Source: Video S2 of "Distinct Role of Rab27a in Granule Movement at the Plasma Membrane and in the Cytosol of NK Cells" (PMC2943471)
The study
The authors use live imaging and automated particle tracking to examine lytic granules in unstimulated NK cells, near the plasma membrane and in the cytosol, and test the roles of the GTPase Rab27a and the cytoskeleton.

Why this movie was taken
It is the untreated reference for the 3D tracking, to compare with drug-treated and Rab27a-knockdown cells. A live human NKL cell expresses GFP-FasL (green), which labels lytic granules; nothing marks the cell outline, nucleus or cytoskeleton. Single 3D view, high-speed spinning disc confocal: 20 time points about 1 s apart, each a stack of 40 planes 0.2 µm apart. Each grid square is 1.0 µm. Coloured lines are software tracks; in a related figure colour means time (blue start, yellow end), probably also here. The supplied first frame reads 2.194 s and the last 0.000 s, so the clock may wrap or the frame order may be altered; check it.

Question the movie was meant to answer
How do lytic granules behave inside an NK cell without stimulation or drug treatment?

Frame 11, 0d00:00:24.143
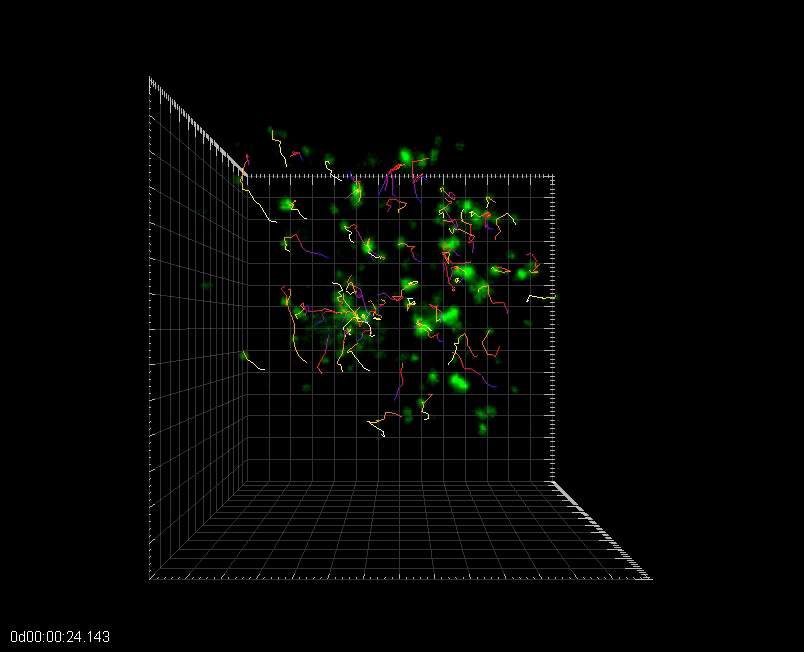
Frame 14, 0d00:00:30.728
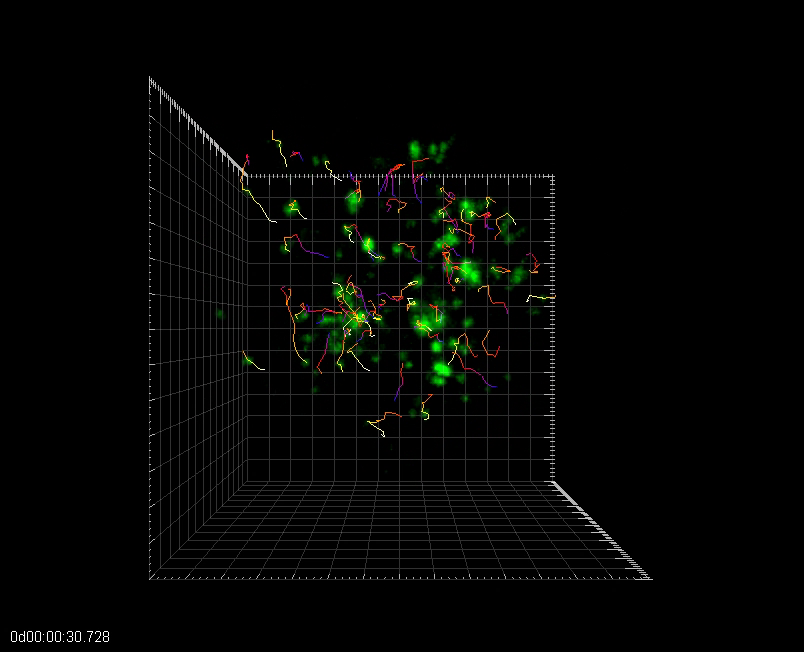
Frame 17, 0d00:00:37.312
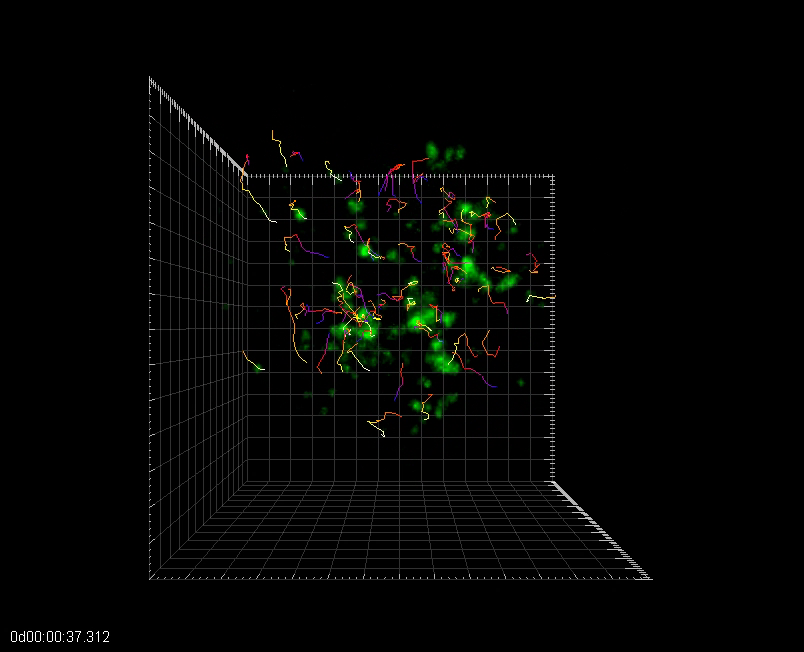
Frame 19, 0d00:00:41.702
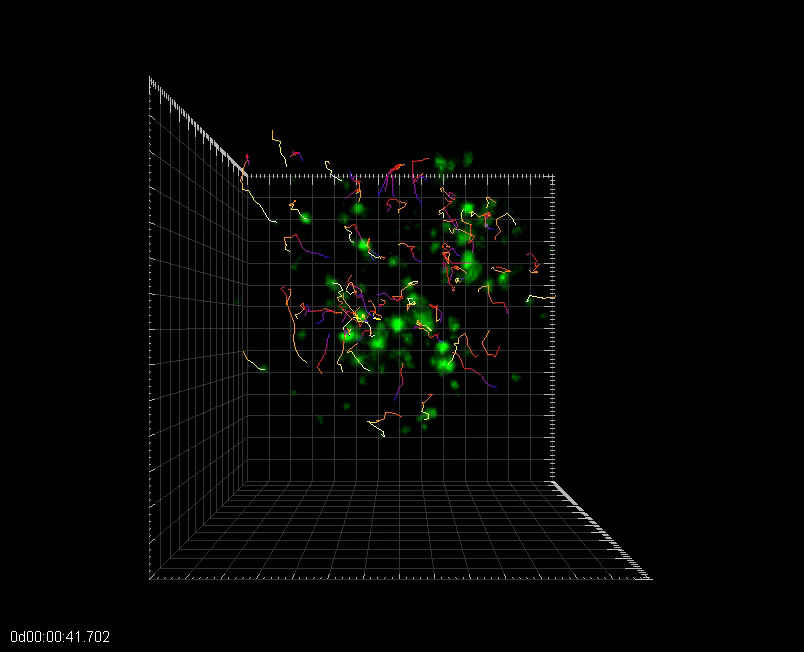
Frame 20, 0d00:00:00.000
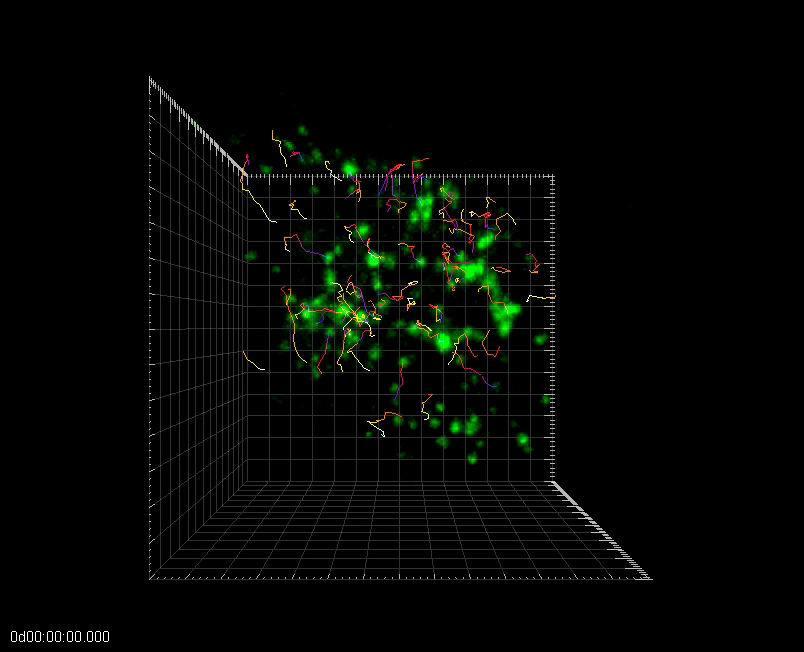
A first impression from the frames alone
The track-crossing site loses its core signal while bright foci appear around it. Seen: tracks radiate from one point that keeps its place for most of the recording. Between frames 17 and 19 the signal at that point falls by more than half. Distinct foci become prominent below it and between it and the central-right group, and several late-coded track ends point away from the crossing. Known: in resting cytotoxic lymphocytes, granules move along microtubules to and from the organising centre. Inference: this may be a resting trafficking hub that switches from holding granules to releasing them, with no target present. Granules arriving from the central-right group, or a change in depth, could give part of the same pattern. The background does not explain spontaneous partial emptying of a hub.

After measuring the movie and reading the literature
One granule clump leaves a resting granule hub
In one unstimulated killer cell, one clump of killing granules moves away from a spot where granules gather during the last seven seconds, but the centre of the spot stays lit and the outflow is no larger than granule traffic seen elsewhere in the same cell.

The tests that would settle this cannot be run here: the movie is one rendered view without depth, nothing marks the centrosome, and the event comes once, at the end, in the only untreated 3D cell.

An unstimulated NK cell has one place, left of the field centre, where granule tracks meet. The first reader proposed that this hub loses over half its core signal between frames 17 and 19 and releases granules. The file starts one frame late (frame 20 is time zero) and frames are 2.2 s apart; the field dims by 48%.

The central spot persists, losing about 10% over those frames. The half-micron zone loses 36-44% from frame 17 and 47-53% from frame 16, while the field loses about 5%. The hub's earlier two-frame ratios never fell below 0.78; these are 0.59 and 0.64. Yet the drop follows a refill, and relative to the dimming cell the core still ends at 1.13 times its starting value.

Of three late foci, one, at lower right, moves from 11 to 31 pixels from the hub at fairly steady brightness. The lower-left one brightens on the flank without a clear outward path, and the third comes from the central-right group toward the hub. The paper's own tracks near the hub run both outward and inward.

A flow measure that recovered a synthetic 6-pixel expansion shows outward motion over frames 16-19, but 11% of windows in this cell were as outward or more. Similar windows occur in 2 of 3 other movies, latrunculin and Rab27a knockdown, and not with nocodazole. Against a purely ordinary reading, core loss together with gain around it is uncommon: 6% of 272 bright-cluster events. A stronger outward bias from linked spots depended on threshold and I discard it.

The best reading is ordinary two-way granule traffic at a granule-rich centre, caught as one clump leaves. The motor, and the identity of the centre as the organising centre, are inferred. Part of the loss may be in depth.

The paper says most resting granules move and long-range motion needs microtubules. Its Figure 3 shows this same cell and crossing, unmentioned. Several pooled-statistics figures of the same experiment remain unopened. The nearest known result is the vesicle cloud that holds and releases selected vesicles in other cells; resting NK granules are elsewhere called scattered. What is new is one departure in one cell, so interest is low. Raw 3D tracks with a centrosome marker over minutes would decide.

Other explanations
1. Inflow from the central-right group as sole cause, about 5%: true of 1 of 3 foci and it supplies part of the ring gain, but does not explain core loss or the lower-right focus.
2. Bleaching or field dimming as sole cause, about 5%: explains the slow decline (48%), not the frame 16-19 drop when the field loses about 5%.
3. Depth change or loss from the stack, about 10%: cannot be measured in one view. The 15% loss within 32 px exceeds the field's fall, so some signal left laterally or in depth. The steady flux of the lower-right focus argues against depth for that focus only.
4. A regulated switch from holding to release, about 5%: not tested directly; outward flow is within the traffic background, and the spot-tracking support for it did not survive changes of threshold.

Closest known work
Nearest opened: PMC4930482 (passages): in other cell types a perinuclear vesicle cloud holds most vesicles and releases selected ones for fast two-way transport. Same idea of hold and release; differs in cell and organelle. What is left as new is only one such departure, in one resting NK-line cell.
PMC2943471 (opened, source): same cell and tracks; does not report distance to a centre over time in the parts read.
PMC11844255 (opened, passages): granules scattered in resting YTS NK cells, converging to the organising centre on activation, more dispersed without GCC2. Same holding-versus-dispersal theme; activation-driven.
PMC5826174 (opened, passages): review of two-way granule movement along microtubules at the synapse, dynein inward, kinesin-1/Rab27a outward.
PMC3494098 (opened, passages): review of convergence after activation.
PMC2893988 (tried, a check, not in the open collection): known only by title.

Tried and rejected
Spot linking gave an outward step of 3-4.5 px in most intervals from frame 13, but spots were selected by starting position. With time-symmetric selection it fell to 1.9 px at threshold 25, gate 14; across 12 threshold and gate settings it ranged from -0.06 to 2.36, lowest at threshold 15. Discarded, though windows that outward were rare at the one setting compared (0.2%).
Variational optical flow gave +1.6 to +1.9 px for frames 16-19, negative for 12-16; it has no background comparison because the wider scan returned nothing. The local flow method has both a positive control and a background.
Two-frame loss at single spots is a poor null because granules move off their pixel (median ratio 0.32-0.42).
My first version said two clumps leave; the lower-left focus shows no net outward path, so this is narrowed to one.

